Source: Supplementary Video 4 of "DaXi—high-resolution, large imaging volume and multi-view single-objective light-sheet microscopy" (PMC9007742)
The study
The authors build a light-sheet microscope that uses one objective near the sample for both illumination and detection, and test it on living zebrafish embryos and Drosophila egg chambers.

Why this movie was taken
It is a long recording of one zebrafish embryo, from roughly 24 to 32 hours postfertilization. The label reads "Zebrafish Tail Development". All nuclei carry the histone fusion h2afva-mCherry (561 nm excitation); no treatment is compared. The embryo lies in very soft (0.1%) agarose with tricaine anaesthetic at about 28 °C. It is one panel, after a title card. Colour shows depth, not different markers: blue is 0 µm and red 276.9 µm; in the paper's similar figures blue is near the coverglass. The volume is 3,000 × 800 × 300 µm, from two views. The caption gives 390 time points, 73 s apart, over 8 h, but the printed clock ends at 322.8 min, so exact timing is uncertain. Scale bar 200 µm.

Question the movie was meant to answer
What do the nuclei and tissues of the trunk and tail do over these hours, and where?

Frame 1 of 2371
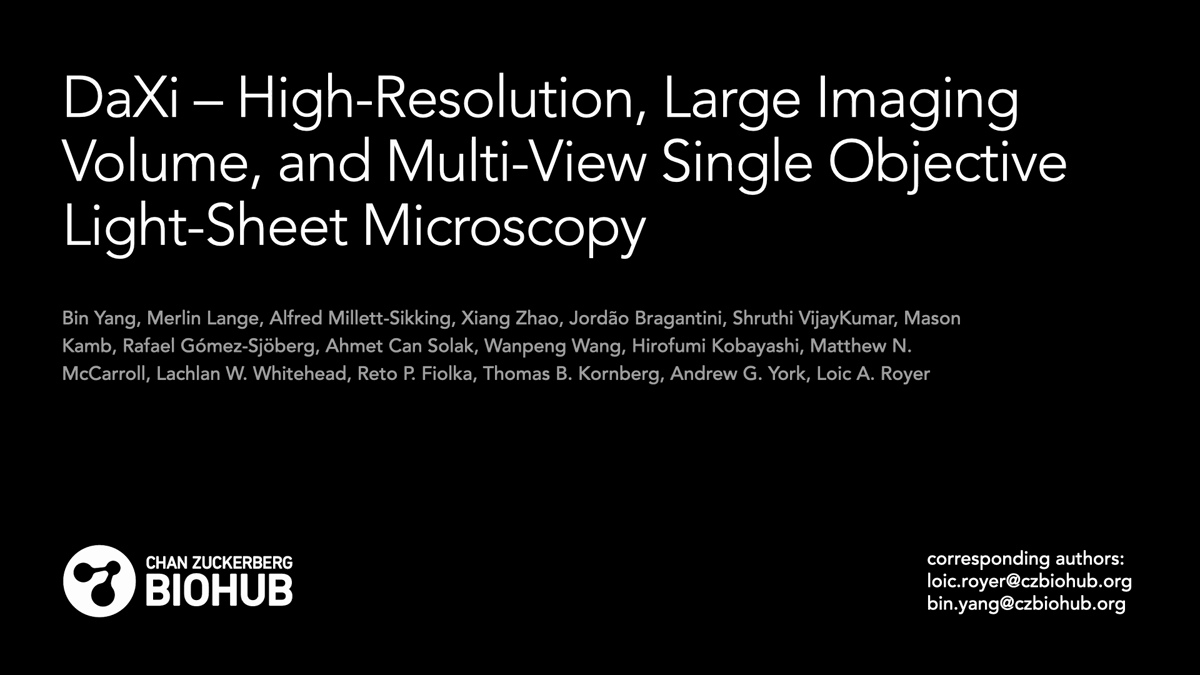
The embryo to be filmed is a zebrafish at about 24 hours postfertilization, when its body axis is laid out but the tail is still being finished. At this age, other work shows, somite formation is ending: the tailbud's last progenitors feed the neural tube, notochord and paraxial mesoderm. Somites are maturing into chevron-shaped myotomes as muscle fibres elongate and slow-fibre precursors move outward. Notochord cells inflate vacuoles inside a stiff sheath, which straightens and lengthens the axis. Around them, epidermis extends into the median fin fold, neural crest cells migrate, the posterior lateral line primordium travels tailward along the flank, and blood starts to circulate through the axial vessels.

H2afva-mCherry is incorporated into chromatin, so every nucleus can report position, shape, crowding and division, whereas membranes, fibres and vacuoles must be inferred. Tricaine blocks the voltage-gated sodium channels that drive twitching, and the very soft agarose should let the tail grow, so movement should mostly reflect morphogenesis.

The recording asks where nuclei divide, migrate and rearrange as trunk and tail mature. This frame is only the title card; no embryo is visible, so its starting state cannot yet be judged.

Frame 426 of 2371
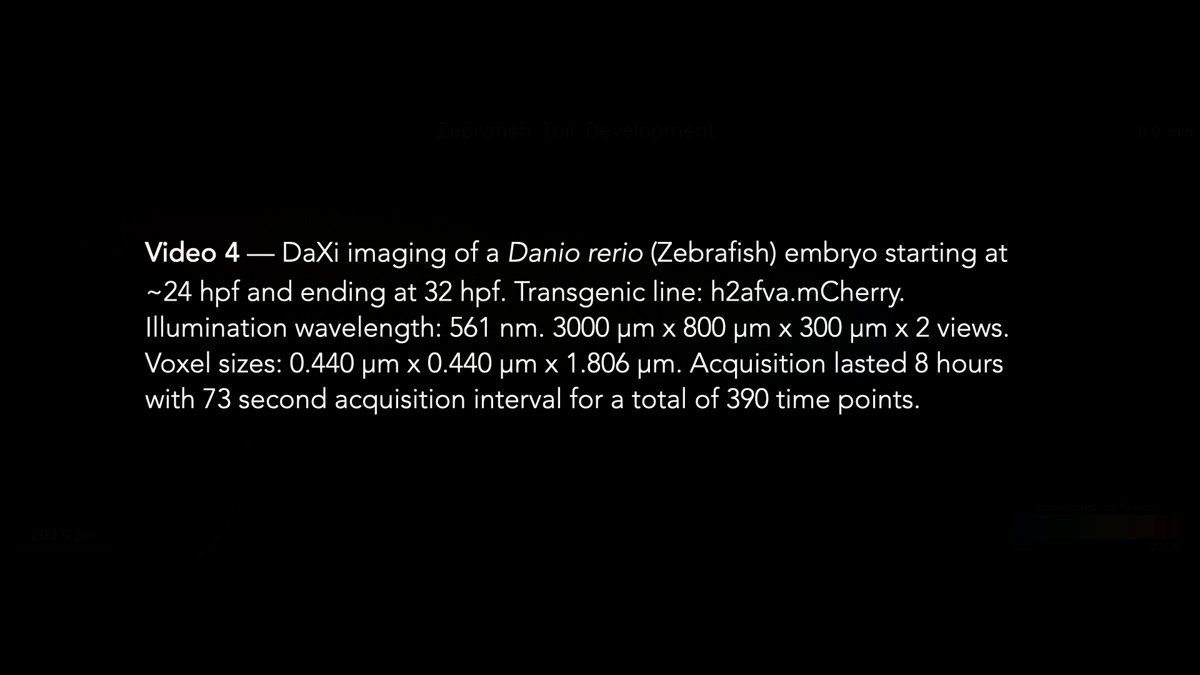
The embryo still cannot be read: the caption card fills this interval, and the recording is only starting to fade in behind it, so no nucleus or tissue has been seen to change.

The stated sampling does tell us which behaviours the nuclei could reveal. In zebrafish embryos of this age, chromosome condensation and separation take minutes to tens of minutes, so a 73 s interval should catch a dividing nucleus several times. The lateral line primordium, known from other work to crawl at very roughly 100 µm per hour, would advance only about 2 µm between time points and should be easy to follow. Circulating blood cells travel far too fast to track individually. Voxels of 0.44 by 1.8 µm are fine enough for nuclei several micrometres wide, although tightly packed neural tube nuclei may blend together in a depth-coded projection.

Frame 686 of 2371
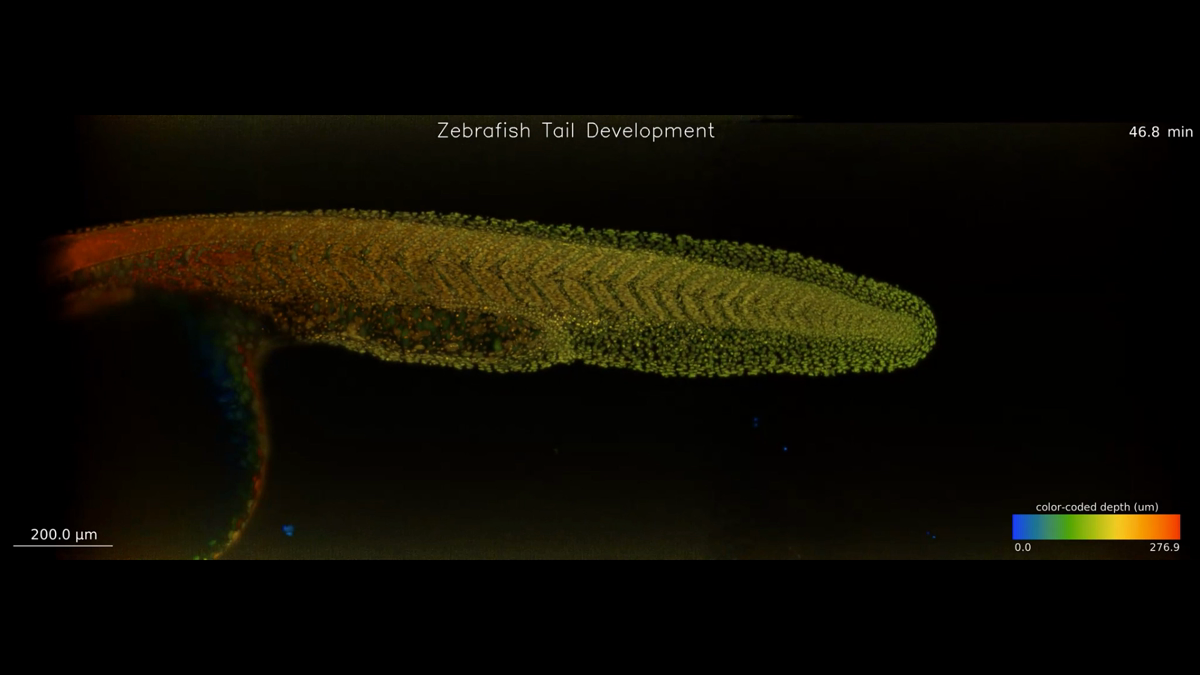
The whole body sinks away from the coverglass, and the tail swings furthest. From 3.6 to 46.8 min the tail tip passes from near the shallow limit to mid-depth, about 100 µm, mostly in the first 30 min, while the trunk reads roughly 40 µm deeper. A shift this fast and graded looks like passive settling or a sideways bend in soft agarose, so my earlier expectation that motion would mostly reflect morphogenesis needs caution.

The tip also advances about 65 µm, but the vent moves about 45 µm with it. Only some 20 µm is tail elongation, roughly 25-30 µm per hour; levelling of the tail accounts for only a few micrometres of that. The axis is already nearly straight.

Segmentation is well advanced: myotome nuclei form chevrons that narrow into a small, densely packed tip. Spaced nuclei form a fin fold around the tail, and scattered ones cover the nucleus-poor yolk extension. On the mid-flank of the anterior trunk, an elongated patch of packed nuclei shifts tailward past the chevrons by a few tens of micrometres. Its place and motion suit the posterior lateral line primordium, though its outline is still blurred. Divisions cannot be resolved.

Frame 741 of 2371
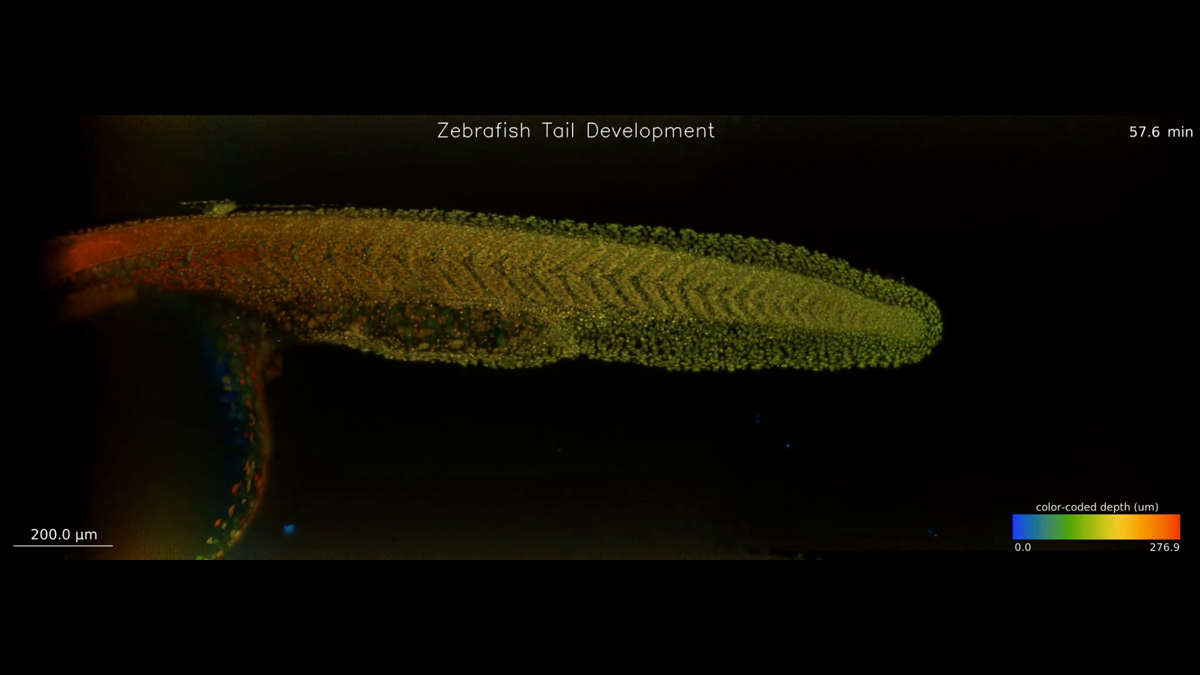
The tail has largely finished its swing and any lengthening is slow. Its depth stays nearly constant, while the tip creeps about 12 µm further from the trunk in 10.8 min. The vent moves about 9 µm the same way, so vent-to-tip length gains only about 4 µm, close to measurement error but compatible with 20-30 µm per hour. Tail and vent also rise together by about 10 µm dorsally, a small drift of the body. The remaining growth would fit notochord vacuoles inflating against their sheath, together with tissue added at the tip, but nuclei alone cannot separate these.

The myotome chevrons keep their spacing and order, and the fin-fold nuclei travel with the axis, so the tail is moving as a coherent tissue. No new segment boundary can be identified. The packed mid-flank cluster in the anterior trunk keeps edging tailward, as the lateral line primordium should.

Nuclei over the yolk look sharper and a patch appears above the anterior trunk only in the last frame; both are too abrupt for growth and probably reflect movement during the scan or passing debris.

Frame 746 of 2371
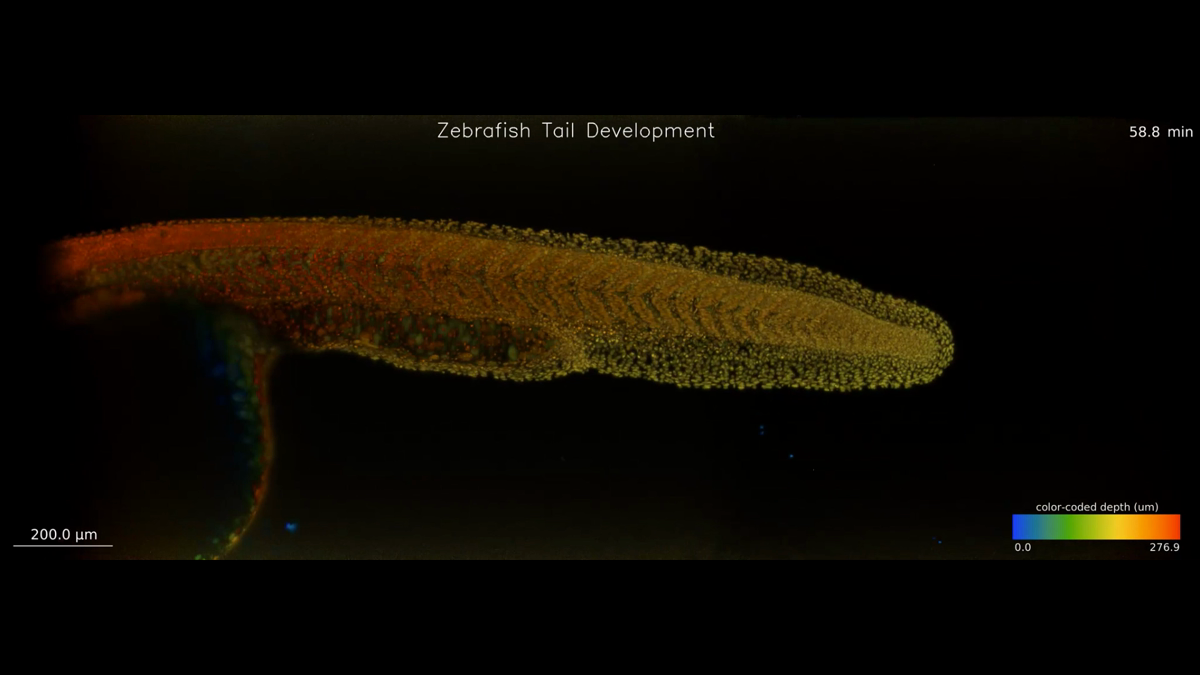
The embryo shifts abruptly as a body; this is not growth. In 1.2 min the tail tip, vent and trunk all slide about 20-25 µm tailward. The ventral shift is graded: about 40 µm at the tip, 30 µm at the vent and 20 µm at the anterior back, so the axis slides and pivots together. Tail growth at the earlier pace would add less than 1 µm. Most of the trunk and tail also read about 40 µm deeper, together. Gel particles below the tail move the same way by a smaller amount, whereas one near the yolk barely moves.

Soft agarose yielding or slipping is the likely cause, perhaps with a change in focus. A residual twitch is possible, but nuclei alone cannot show muscle activity.

The tissues survive the jump intact: myotome chevrons and gaps between fin-fold nuclei keep their arrangement, so cells did not rearrange. The patch above the trunk and the sharper yolk nuclei are gone, which confirms they were transient. Later elongation should be measured against landmarks within the embryo.

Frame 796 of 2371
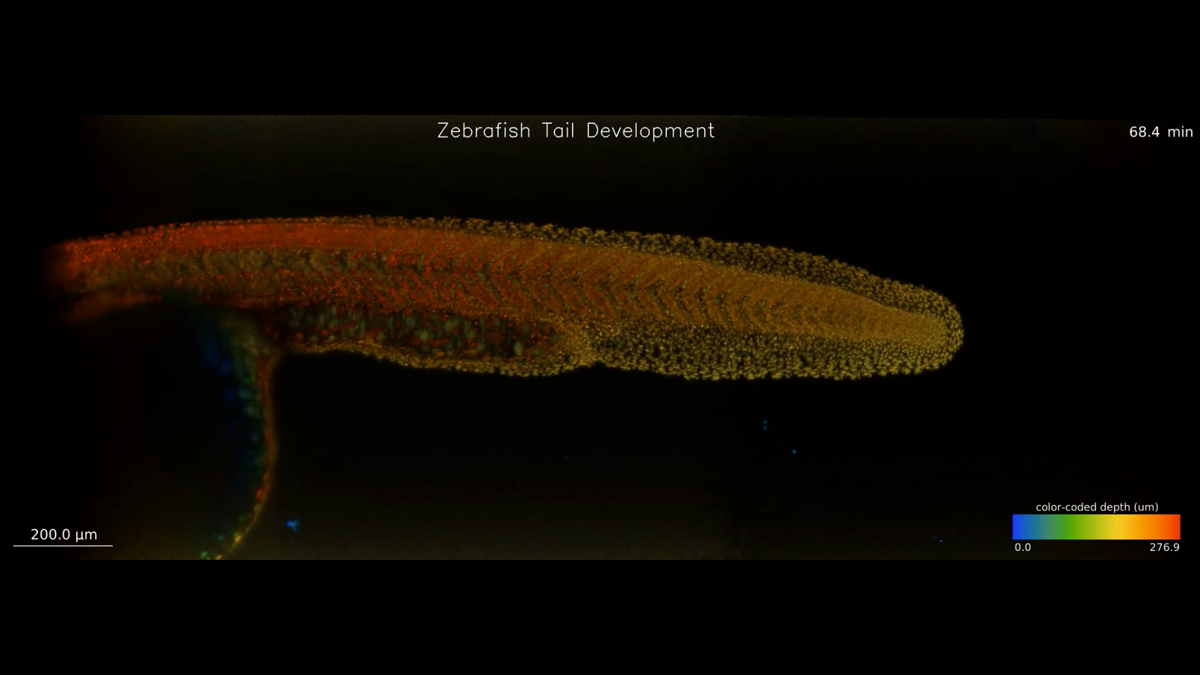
The tail drifts back dorsally, undoing much of its recent ventral jump, while the anterior back stays nearly still. From 58.8 to 68.4 min the tip rises about 30 µm, the fin margin about 25 µm and the vent about 13 µm, mostly in the first 6 min. Slow elastic recovery of the agarose or the bent axis would fit this better than growth; particles below the tail move the same way by less than half as much. The recovery is not complete, because tail and posterior trunk step about 20 µm deeper at 66.0 min while those particles stay shallow. Another slip or a slight roll of the body is likely.

The tip also moves about 19 µm further from the trunk, but the vent travels about 15 µm with it. Only about 5 µm could be tail elongation, near measurement error and compatible with roughly 25-30 µm per hour. Myotome chevrons keep their spacing and a nucleus-free gap in the ventral fin fold persists, so the tissues are carried passively, with no visible rearrangement or new segment boundary.

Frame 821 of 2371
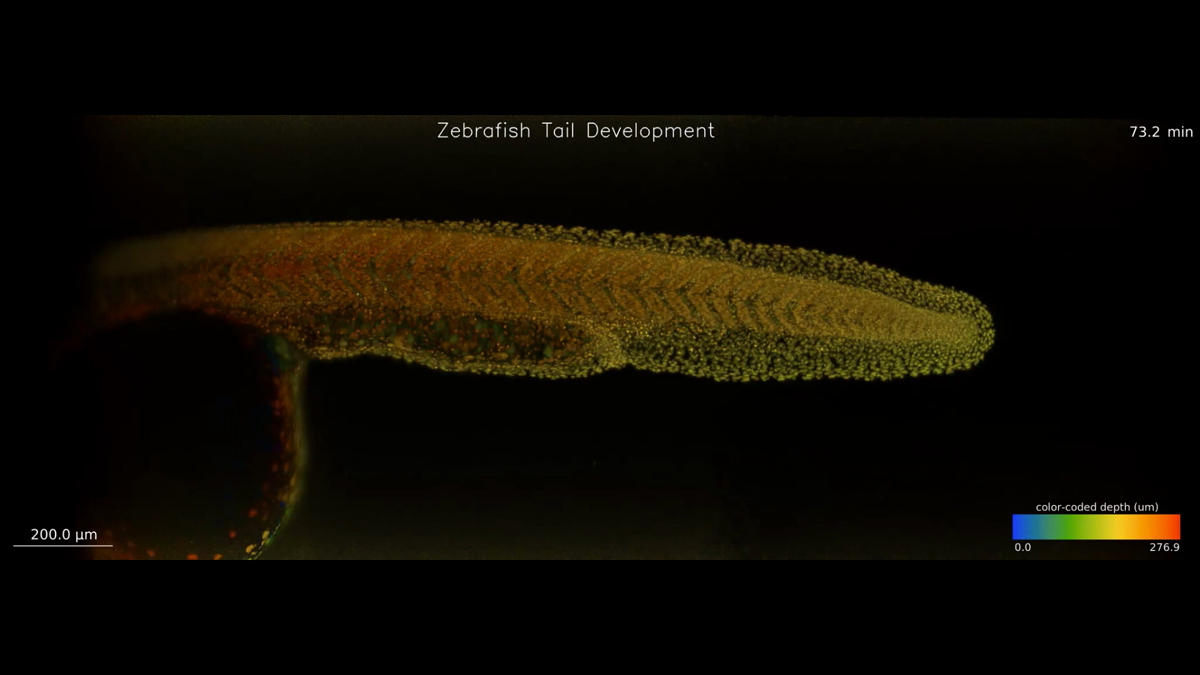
The embryo first sinks further from the coverglass, then the imaged volume seems to be moved to follow it; neither change is growth. Between 68.4 and 69.6 min, trunk and tail step deeper while gel particles stay shallow and tip and vent hardly advance. This supports real sinking or slipping in the soft agarose. In the anterior trunk, myotome chevrons replace the smooth dorsal band, probably because the midline neural tissue has passed beyond the imaged depth, leaving mainly near-side myotome.

At 73.2 min the tip, vent and posterior yolk margin all shift about 55-60 µm tailward, and the tissues read shallower. Shallow gel particles and near-side yolk nuclei disappear while deeper yolk nuclei appear, as expected if the volume was re-centred deeper. The packed mid-flank cluster, missing while the body lay too deep, is visible again. It probably therefore belongs to the deeper flank; lateral line primordia run between skin and somites (PMC7688310).

The vent-to-tip distance changes little. Growth would add only about 2 µm, too little to measure here. Posterior chevrons keep their order, so no cell rearrangement or new segment can be claimed.

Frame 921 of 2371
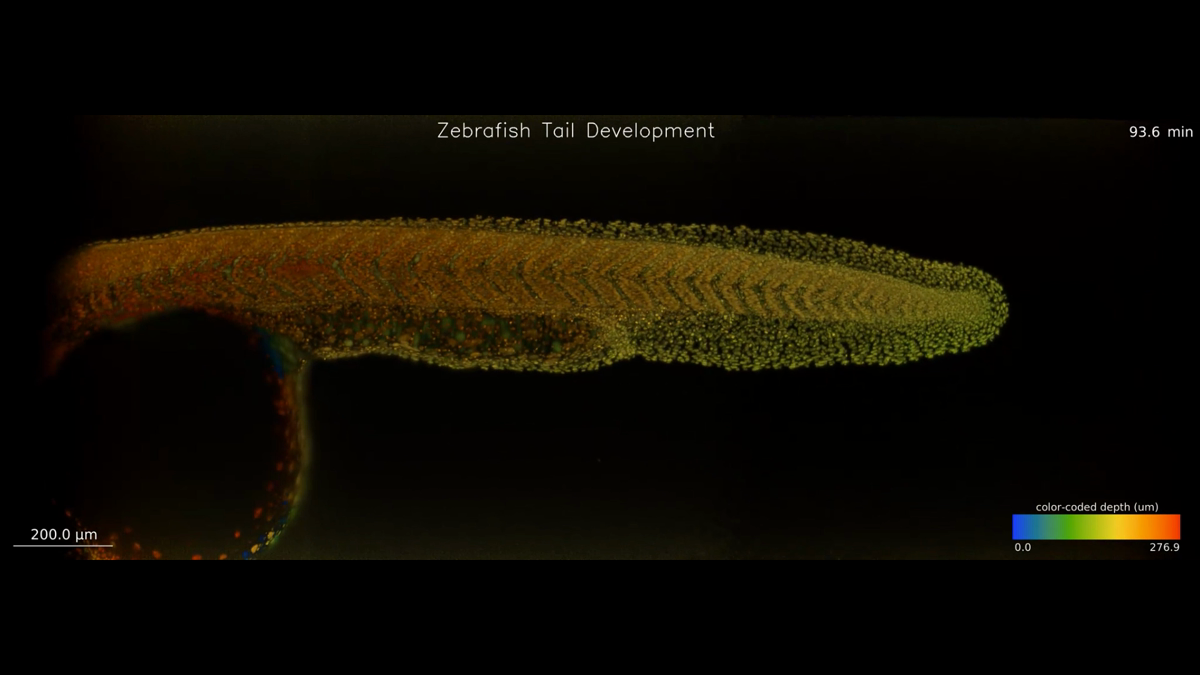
The tail lifts dorsally and keeps lengthening modestly. Between 73.2 and 93.6 min its tip rises about 50 µm, the vent about 18 µm, and the back barely moves. Trunk and tail tilt up together, the tail about twice as much, so the axis pivots as it loses a degree or so of ventral bend. The tail end also tilts gradually toward the coverglass. Continued stiffening of the notochord could straighten it, although slow recoil of the agarose after its slips remains possible.

The tip also advances roughly 28 µm from the trunk and the vent about 20 µm. Vent-to-tip distance therefore grows about 10 µm, or 30 µm per hour, measured within the embryo, though the tilt still adds uncertainty.

The anterior trunk sharpens abruptly by 76.8 min, probably an imaging adjustment, and the mid-flank cluster now stands out. It is roughly 100 µm long, finely packed, and reads deeper than the surrounding muscle nuclei. It edges tailward by perhaps 15 µm, covering the chevron apices it lies over, as expected of the lateral line primordium. Posterior chevrons look crisper, but no new boundary is clear. Fin-fold nuclei travel with the axis, with no divisions resolvable.

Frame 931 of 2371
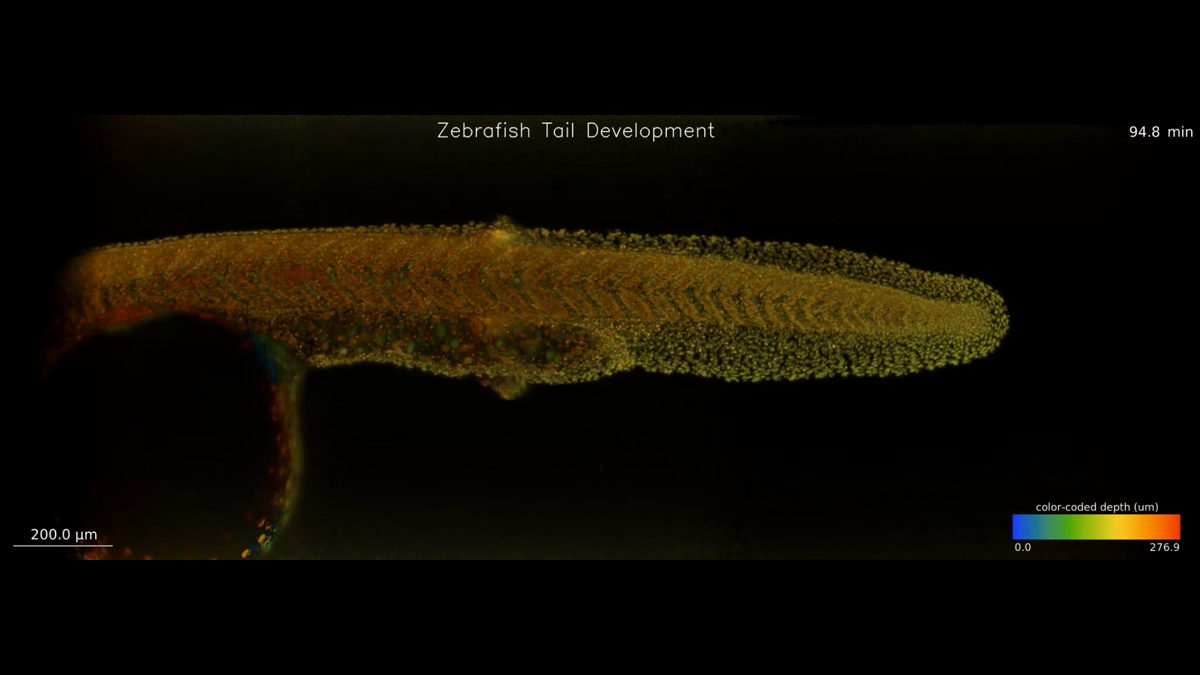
The embryo makes another brief whole-body movement; no tissue has grown or folded. Within a single 1.2 min step, the vent and tail shift roughly 20-25 µm ventrally and the anterior back about 14 µm. Tail tissues also read deeper, while the tip hardly advances. Growth would add less than 1 µm in this time.

Blurred bulges appear together on the dorsal fin fold and the ventral yolk-extension margin, at one axial level, with a deeper-reading patch between them. The trunk ahead of that level shifts about 12 µm headward, while the tissue behind it keeps its place along the axis. No outgrowth or extruded cell mass would form so fast and so nearly paired. The axis probably jerked or rolled as the scan crossed that level, smearing its nuclei outward. A muscle twitch under incomplete tricaine block, or another slip in the soft agarose, could do this.

The patch before the earlier jump may have been similar mid-scan motion. Myotome chevrons behind the bulges stay in order, so there is no sign of lasting rearrangement there.

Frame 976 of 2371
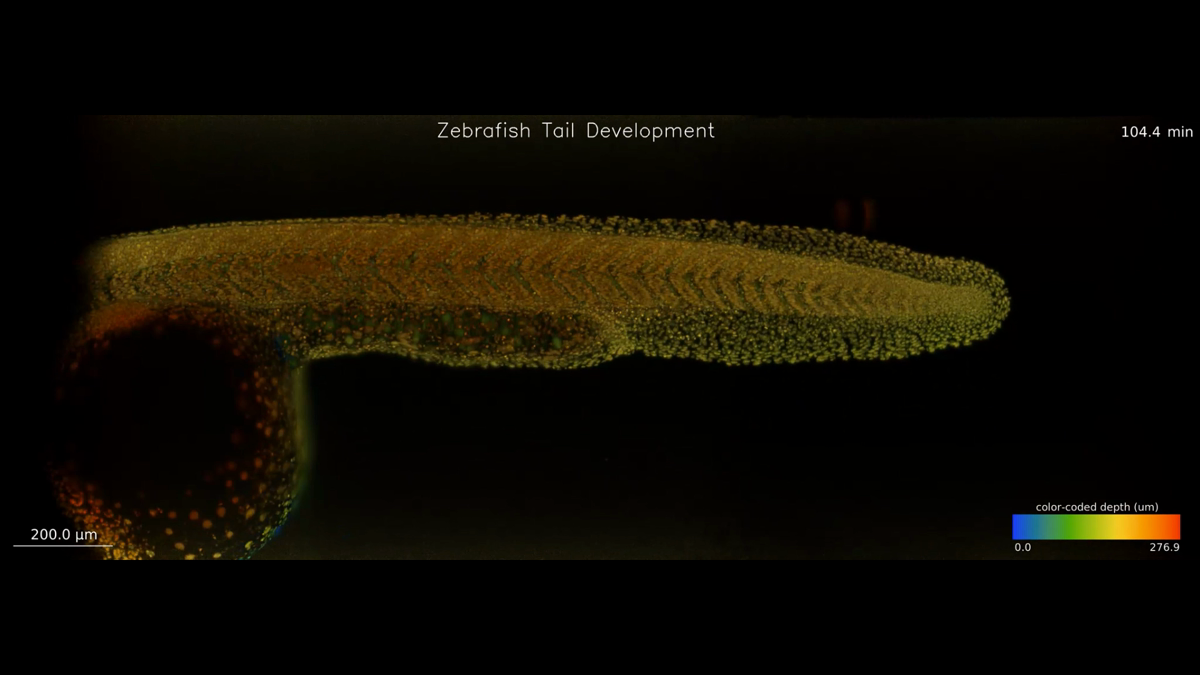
The embryo recoils from its jerk and then holds still, with no sign of growth. The paired bulges are gone one step later, at 96.0 min, and the fin and yolk-extension margins are smooth again, which supports motion smear rather than outgrowth. The tail tip rises about 35 µm dorsally, more than half of it in that first step, as expected if the bent axis and soft agarose spring back. The trunk also reads deeper as this happens, so some sinking or roll probably accompanies the recoil.

The step deeper at 99.6 min differs, because shallow gel particles come into view with it. The mid-flank cluster in the anterior trunk is lost from view. At 104.4 min the particles vanish, the tissues read shallower, the cluster returns faintly, and many scattered nuclei appear on the yolk's deep side. The scanned range probably shifted and was re-centred; those nuclei, likely of epidermis or the yolk syncytial layer, were revealed rather than newly divided or migrated.

Vent-to-tip length changes within measurement error, since growth would add only about 4 µm. The tail chevrons keep their order.

